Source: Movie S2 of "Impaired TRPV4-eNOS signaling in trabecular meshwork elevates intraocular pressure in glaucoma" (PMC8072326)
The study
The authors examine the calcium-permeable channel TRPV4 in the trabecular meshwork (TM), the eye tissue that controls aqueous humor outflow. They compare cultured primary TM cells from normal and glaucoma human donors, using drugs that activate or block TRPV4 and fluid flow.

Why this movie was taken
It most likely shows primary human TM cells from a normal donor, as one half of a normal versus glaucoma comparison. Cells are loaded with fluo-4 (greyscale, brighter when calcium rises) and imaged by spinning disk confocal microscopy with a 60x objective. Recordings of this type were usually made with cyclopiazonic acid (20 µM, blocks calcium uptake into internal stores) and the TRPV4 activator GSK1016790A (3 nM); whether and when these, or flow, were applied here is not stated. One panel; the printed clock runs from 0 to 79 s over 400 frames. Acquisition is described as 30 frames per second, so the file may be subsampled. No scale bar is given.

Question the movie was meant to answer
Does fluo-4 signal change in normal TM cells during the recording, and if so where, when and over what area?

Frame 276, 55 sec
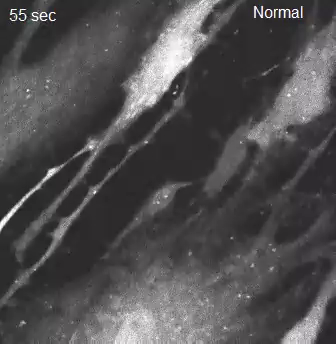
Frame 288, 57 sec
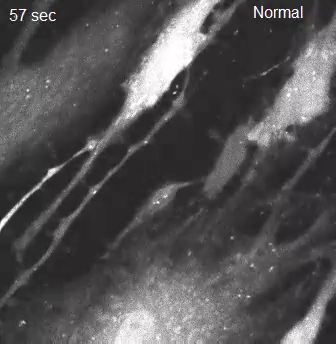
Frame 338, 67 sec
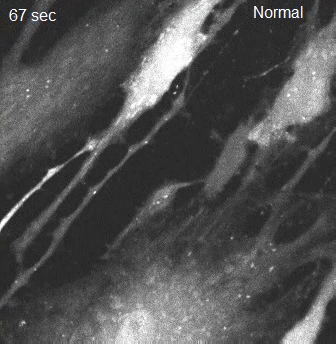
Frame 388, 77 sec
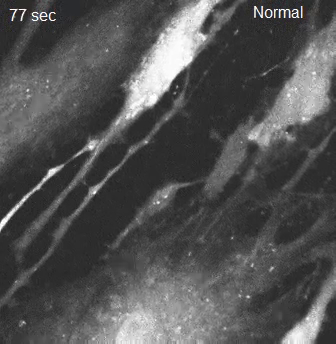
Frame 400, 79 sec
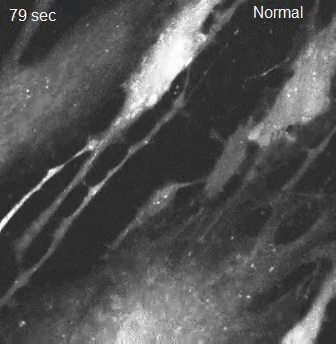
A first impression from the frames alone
Two calcium events on one process both arise where a short spur points toward the neighbouring process. Seen: the first swelling fires at about 52 s and carries a small spur toward the spindle's process. A second site nearer the spindle body, also with a spur toward that process, rises from about 69 s and is still bright at 79 s. The process between them stays dimmer, and the first site does not refire. Inference: these may be contact or adhesion points where channels, or stores next to the membrane, are concentrated, so position along the process is not random. Two events are too few to establish this, and a locally thicker volume could make entry easier to see. In other cells TRPV4 is linked to adhesions, so contact-associated entry is plausible but untested here.

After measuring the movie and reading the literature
Calcium bursts near side-branches: real, but placement unproven
Two of three local calcium bursts on one thin cell process began close to small side-spurs, but the third did not and most spurs stayed silent, so one movie cannot show that contact points decide where calcium enters.

The decisive tests cannot be run from this movie. No adhesion or channel stain exists for these cells, no blocker was applied in the recording, and only one process carries the events. What can be counted gives a mixed answer: two of three clear events on that process lie near a bridged spur, and three of five bridged spurs stayed silent.

The events themselves are real. The first fires at about 52 s in a swelling of a thin beaded process beside the large spindle cell, reaches about four times resting brightness, and spreads along the cable. The second starts at about 69-70 s at a node nearer the spindle body, steps up again at the same place, and is still bright at the end. The reader missed a third, smaller event on the same process at about 65 s, on a bright bead nine pixels from the nearest listed spur. The spurs are anatomy that was there from the start.

Where does each event begin? At the first site the shaft is brightest in absolute terms, but the spur reaches half of its own rise about a third of a frame earlier and shows a larger relative rise. That speaks against simple late filling of the spur. However, the lead is shorter than one frame, the encoding is smooth there, and a small volume may reach its plateau sooner. At the second site the bead leads and the facing shoulder follows. The two sites therefore disagree.

Placement tests, all made after seeing the events, range from P of about 0.02 to 0.13, depending on the spur list, volume weighting and the third event. A bright-bead rule does about as well, P of about 0.035, also with two of three events. An event elsewhere in the field and the single glaucoma flash on an isolated tag do not help the spur idea.

The source supplement covers the ordinary part. It shows this field in CPA plus the TRPV4 activator, and describes sparklets in intercellular tube-like structures resembling tunnelling nanotubes. The time courses resemble the published traces. That the route is TRPV4 in this recording is inferred. Published staining puts TRPV4 with beta-catenin in TM and endothelial cells, so contact-linked entry is plausible but untested. The best reading is sparklets in a thin process, already noted by the authors, with an unproven hint about position.

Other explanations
1. Contact or adhesion sites at spurs concentrate entry (about 0.15). For: 2 of 3 events within 5 px of bridged spurs; the S1 spur leads by about 0.3 frame. Against: 3 of 5 bridged spurs silent, S3 is off-spur, S2 starts in the bead. P values for S1+S2: bridged spurs 0.021 (uniform), 0.037 (volume-weighted); all bulges 0.054, 0.070. For S1+S2+S3: 0.026, 0.051, 0.098, 0.127. All are post hoc, with spurs listed after seeing the events. No adhesion or cadherin label exists.
2. Bright beads (possibly organelles) mark sites. For: 2 of 3 events within 1 px of a bead, P of about 0.035. Against: S1 is 43 px from a listed bead; post hoc.
3. Thicker volume reports better. For: S1 is a swelling, S2 a brightness peak. Against: dF/F also peaks within about 2 px of the same places, though clipping and background limit this.
4. Compression artefact (under 0.03 for S1-S3; likely for the frame 112-125 rise). Onsets at 326 and 350 fall at or next to the 25-frame refresh (326, 351), which speaks against me; but S3 decays over a few frames, and S2 is already rising before frame 351 and later fluctuates.
5. Store release rather than influx (about 0.1, can combine with the others). CPA makes it less likely but does not exclude it.

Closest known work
Nearest: PMC8072326 (source; passages, SI and figures opened). Same field, with sparklets in nanotube-like processes reported. Left as new: only the suggestion that sites sit at spurs facing a neighbour, which is not established here.
PMC4980693 (opened at passages): human TM cells, TRPV4 in membrane patches with beta-catenin co-staining; TRPV4 drives stress fibre and focal adhesion changes. Makes contact-linked channels plausible; no event map along processes in the passages read.
PMC5698423 (opened at passages): TRPV4 clusters with beta-catenin in endothelial cells and separates under shear. Protein location, not calcium events at spurs.
PMC7693753 (opened at passages): TM cells form filopodia and tunnelling nanotubes. Explains the structures; no calcium mapping in the passages read.
PMC6692577 (opened at passages): TRPV4 agonist signals in endothelium amplified by store release; CPA is present here.
PMC3765507, PMC6791503, PMC7438061, PMC11974816 (titles and openings only): leads on TRPV4 or local calcium at projections and processes.

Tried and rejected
Tests the claim needs. Run: placement against uniform and volume-weighted chance (mixed, P 0.02-0.13), search for off-spur events (found, against the claim), rise-time order spur versus shaft (S1 weakly for, S2 against), the other movie (not testable). Cannot be run from this file: adhesion, cadherin or TRPV4 staining, antagonist, uncompressed fast recording, more processes.
Withdrawn: my earlier rejection of the spur as S1's origin. It rested on absolute brightness, and normalised timing points slightly the other way.
Rejected: the spur as newly formed (present from frames 1-60); the frame 112-125 rise as a secure event; the late S1 rise as a refire.
Other steps: kymographs, difference maps, field-wide search, straightened map, drift and refresh checks. Spur and bead lists were made by eye after seeing events, so all P values are exploratory. A check failed and was rerun as a check.

